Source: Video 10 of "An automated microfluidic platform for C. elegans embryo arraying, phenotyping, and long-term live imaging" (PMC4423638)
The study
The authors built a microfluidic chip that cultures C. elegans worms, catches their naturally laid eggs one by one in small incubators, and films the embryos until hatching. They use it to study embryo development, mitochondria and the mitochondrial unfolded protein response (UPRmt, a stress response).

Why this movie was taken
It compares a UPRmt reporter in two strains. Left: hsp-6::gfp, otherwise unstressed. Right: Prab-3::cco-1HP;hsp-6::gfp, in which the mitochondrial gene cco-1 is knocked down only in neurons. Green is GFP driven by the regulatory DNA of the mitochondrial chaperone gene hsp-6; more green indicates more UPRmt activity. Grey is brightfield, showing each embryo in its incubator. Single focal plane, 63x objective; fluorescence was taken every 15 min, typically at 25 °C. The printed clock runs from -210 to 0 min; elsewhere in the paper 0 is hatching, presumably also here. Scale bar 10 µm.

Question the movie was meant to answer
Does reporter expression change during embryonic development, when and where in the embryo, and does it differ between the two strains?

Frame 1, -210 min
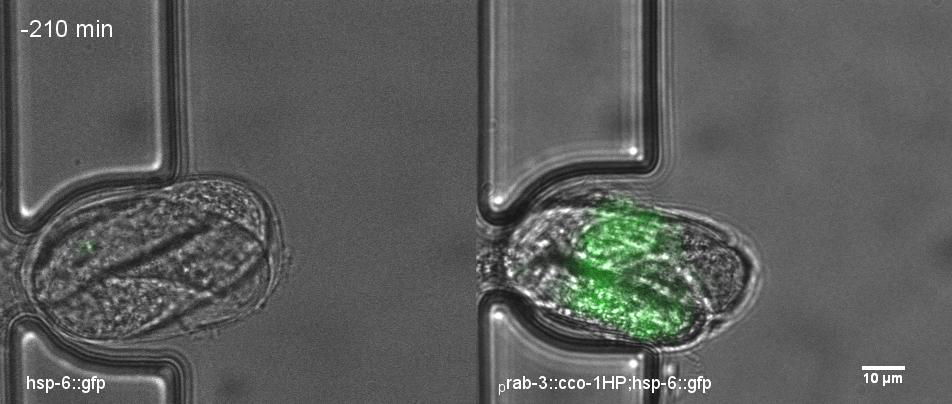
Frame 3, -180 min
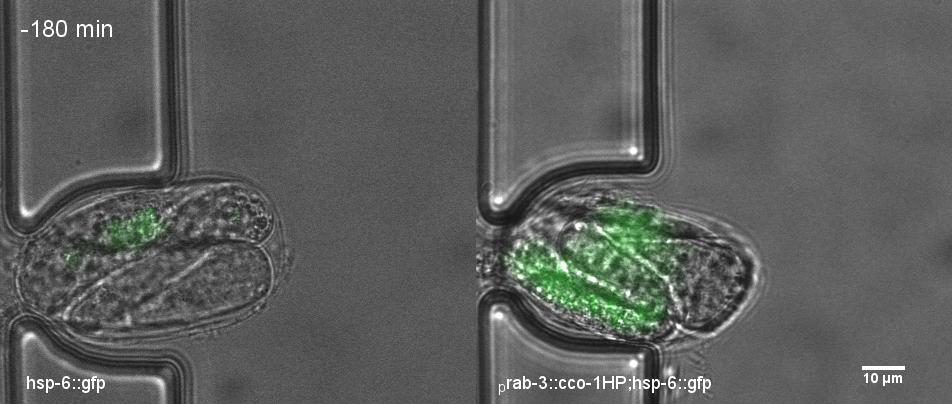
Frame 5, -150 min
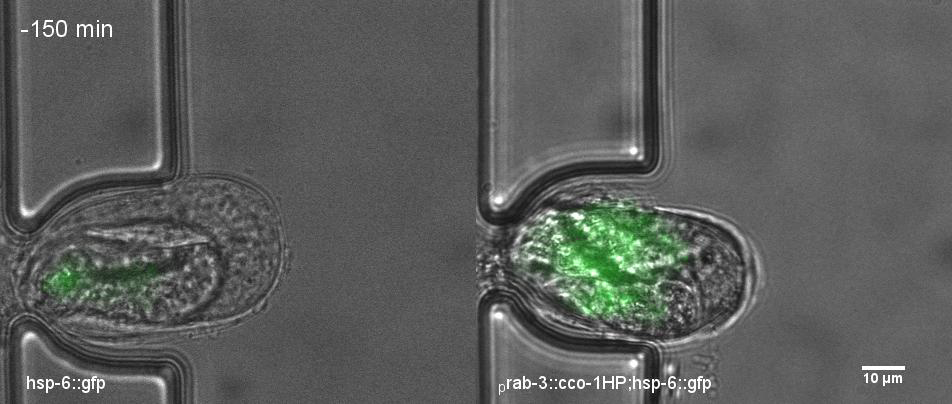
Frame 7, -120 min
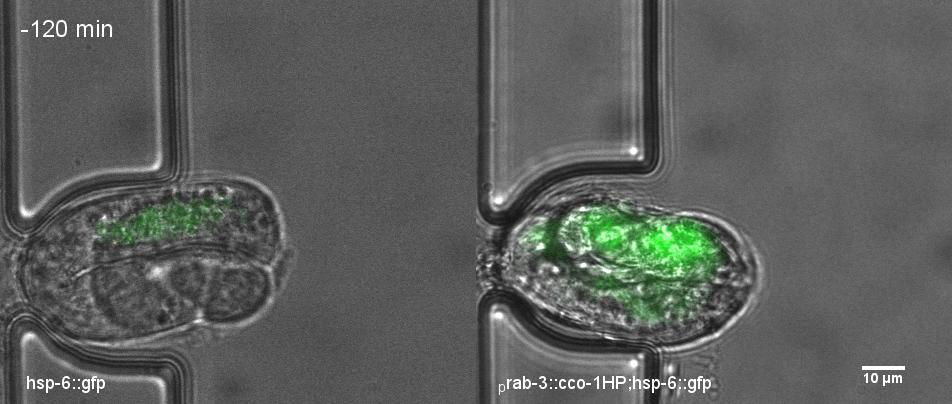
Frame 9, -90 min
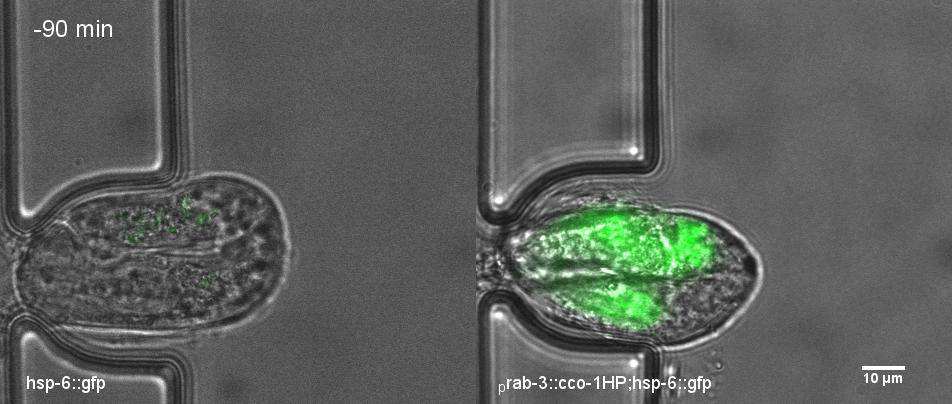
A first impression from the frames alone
Strong, regional UPRmt reporter activity is already present before feeding, at the first frame. At -210 two neighbouring folds already glow while other tissue is dark. GFP takes time to be made and mature, so induction began earlier. Neuron-to-gut UPRmt signalling is known mainly in larvae and adults. If this tissue is gut, the communication works in the embryo. Alternatives: mobile silencing RNA acting directly in gut, maternal effects, or leaky promoter activity. The movie cannot separate them.

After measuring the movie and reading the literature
Stress reporter already glows in mid-body before hatching
In the one filmed worm embryo whose nerve cells carry a mitochondrial knockdown, a stress reporter is already visible three and a half hours before hatching, in mid-body tissue that may be gut, but the movie cannot show whether nerve cells switched it on or whether it is basal or inherited.

What could not be tested comes first. There are no raw images, no reporter-free embryos, no tissue markers and no crosses, and this strain is filmed once. The cause of the early glow is therefore open.

The glow itself is real. In the single knockdown embryo the mean green excess is about 27-44 display units in frames 1-6, against 0.1-4 in the single control embryo; the knockdown is greener in 6 of 6 early frames, with little saturation. The control is not blank: it has faint patches in frames 2-7.

Is the tissue gut? In frames 2 and 3 green covers coarse-grained folds and spares a smooth fold, and coarse granules mark embryonic gut (established knowledge). The gut-marker embryo gives similar patches. But a texture measure supports this in only 3 of 6 early frames; it is flat in two and reversed in one. I call gut likely, about 65-70%, not shown.

Was neuron-to-gut signalling already working? The paper's own data lean against a response building up at this time. Its curve for 21 embryos of this strain is flat at 1.0 from -390 min and rises only near the end. Whatever glows at -210 was, on average, largely there at capture. That favours basal activity, autofluorescence or a maternal contribution (inference). The curve has limits: it averages the whole embryo and is normalised to its own first point, so a raised baseline or a local rise could be hidden. Fig. 5c shows early mid-body green without comment. The text says neurons respond first and that non-autonomous activation is lacking. One embryo with early green of uncertain tissue does not overturn that.

The display limits any comparison between strains. Green outside the embryos is exactly zero, so a floor was cut, and brightfield background differs between the halves by about 12%. The rise in this embryo (27.7 to 130 units) exceeds the paper's two-fold group mean; cutting a floor inflates such a ratio.

Among the first reader's alternatives, mobile RNA is weakened but not excluded: a related line carries sid-1(qt9), unconfirmed for AGD1073. A maternal effect is plausible: the same laboratory later found brighter hsp-6::gfp embryos from drug-stressed mothers.

The deciding experiment is raw imaging of both strains at one exposure from laying, with reporter-free embryos and reciprocal crosses. For now this is a confirmed observation, already partly visible in Fig. 5c, with an undecided cause. Its modest interest is the reminder that normalising to the first frame cannot exclude a strain difference at baseline.

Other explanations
1. Neuron-to-gut signalling already acting before -210 min: about 13%. For: possibly granular tissue glows, control is weaker, and a rab-3p::cco-1 hairpin drives intestinal UPRmt after hatching. Against: flat n=21 curve; texture test fails in 3 of 6 early frames; authors see head/neurons first and deny non-autonomous activation; no crosses.
2. Maternal effect of this strain (stress state or deposited reporter), overlapping the best explanation: about 15% as main cause. For: doxycycline-stressed mothers give brighter hsp-6::gfp embryos; inherited neuronal stress memory is cited in a check. Against: untested here; the glow is regional, not uniform.
3. Mobile hairpin RNA acting in gut: about 2-5%. For: neuronal dsRNA can silence gut genes via sid-1. Against: the related line AGD1072 carries sid-1(qt9). I could not confirm this for AGD1073.
4. Green is in neurons or other non-gut tissue: about 30-35% as to tissue (a separate question from cause). For: hairpin acts in neurons, Fig. 5j labels the head, texture support is weak. Against: frames 2-3, where the coarse-grained fold is bright and the smooth fold dark.
5. Strain difference produced by separately scaled halves: about 10%. Background levels differ; no raw images. This would affect the size of the gap, not the presence of green in the right embryo.
6. Bleed-through of the myo-2p::tdTomato marker listed for AGD1072: a lead for the late head signal only; untested.

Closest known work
NEAREST OPENED: PMC4423638 (source): same strain and movie; about 2-fold late induction, argues against embryonic neuron-to-gut signalling. Left as new: only that early green is present in mid-body and brighter than in one control, which Fig. 5c already shows in part.
PMC6917781 (opened): same group's later chip; hsp-6::gfp rises through embryogenesis and is higher in embryos of doxycycline-treated mothers. Same: embryonic reporter before feeding, maternal influence. Differs: drug, no hairpin, whole-embryo average.
PMC12261959 (passages opened): rab-3p::cco-1 hairpin in sid-1(qt9) drives intestinal UPRmt, needs the germline; no embryo time course in the passages read.
PMC6821342 (passages opened): neuronal dsRNA silences gut genes, sid-1 dependent; L4 larvae.
PMC10399134 (opened; only a reference-list hit) lists Zhang 2021 on inherited neuronal mitochondrial stress; original not opened.
Durieux 2011, source's citation for the strain: not opened.

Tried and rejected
Saturation as cause of the early glow: rejected. Fully dark control: rejected. Brightfield texture as an objective gut test: supportive in 3 of 6 early frames, null or reversed in the other 3, so it does not establish gut. First ellipse misplaced and redone; first texture run returned nothing. Fold difference between strains from the movie: rejected, floor clipped. Wild-type Video 5 was decoded but not analysed (brightfield only). No paper found by search giving an embryo time course of this strain other than the source.

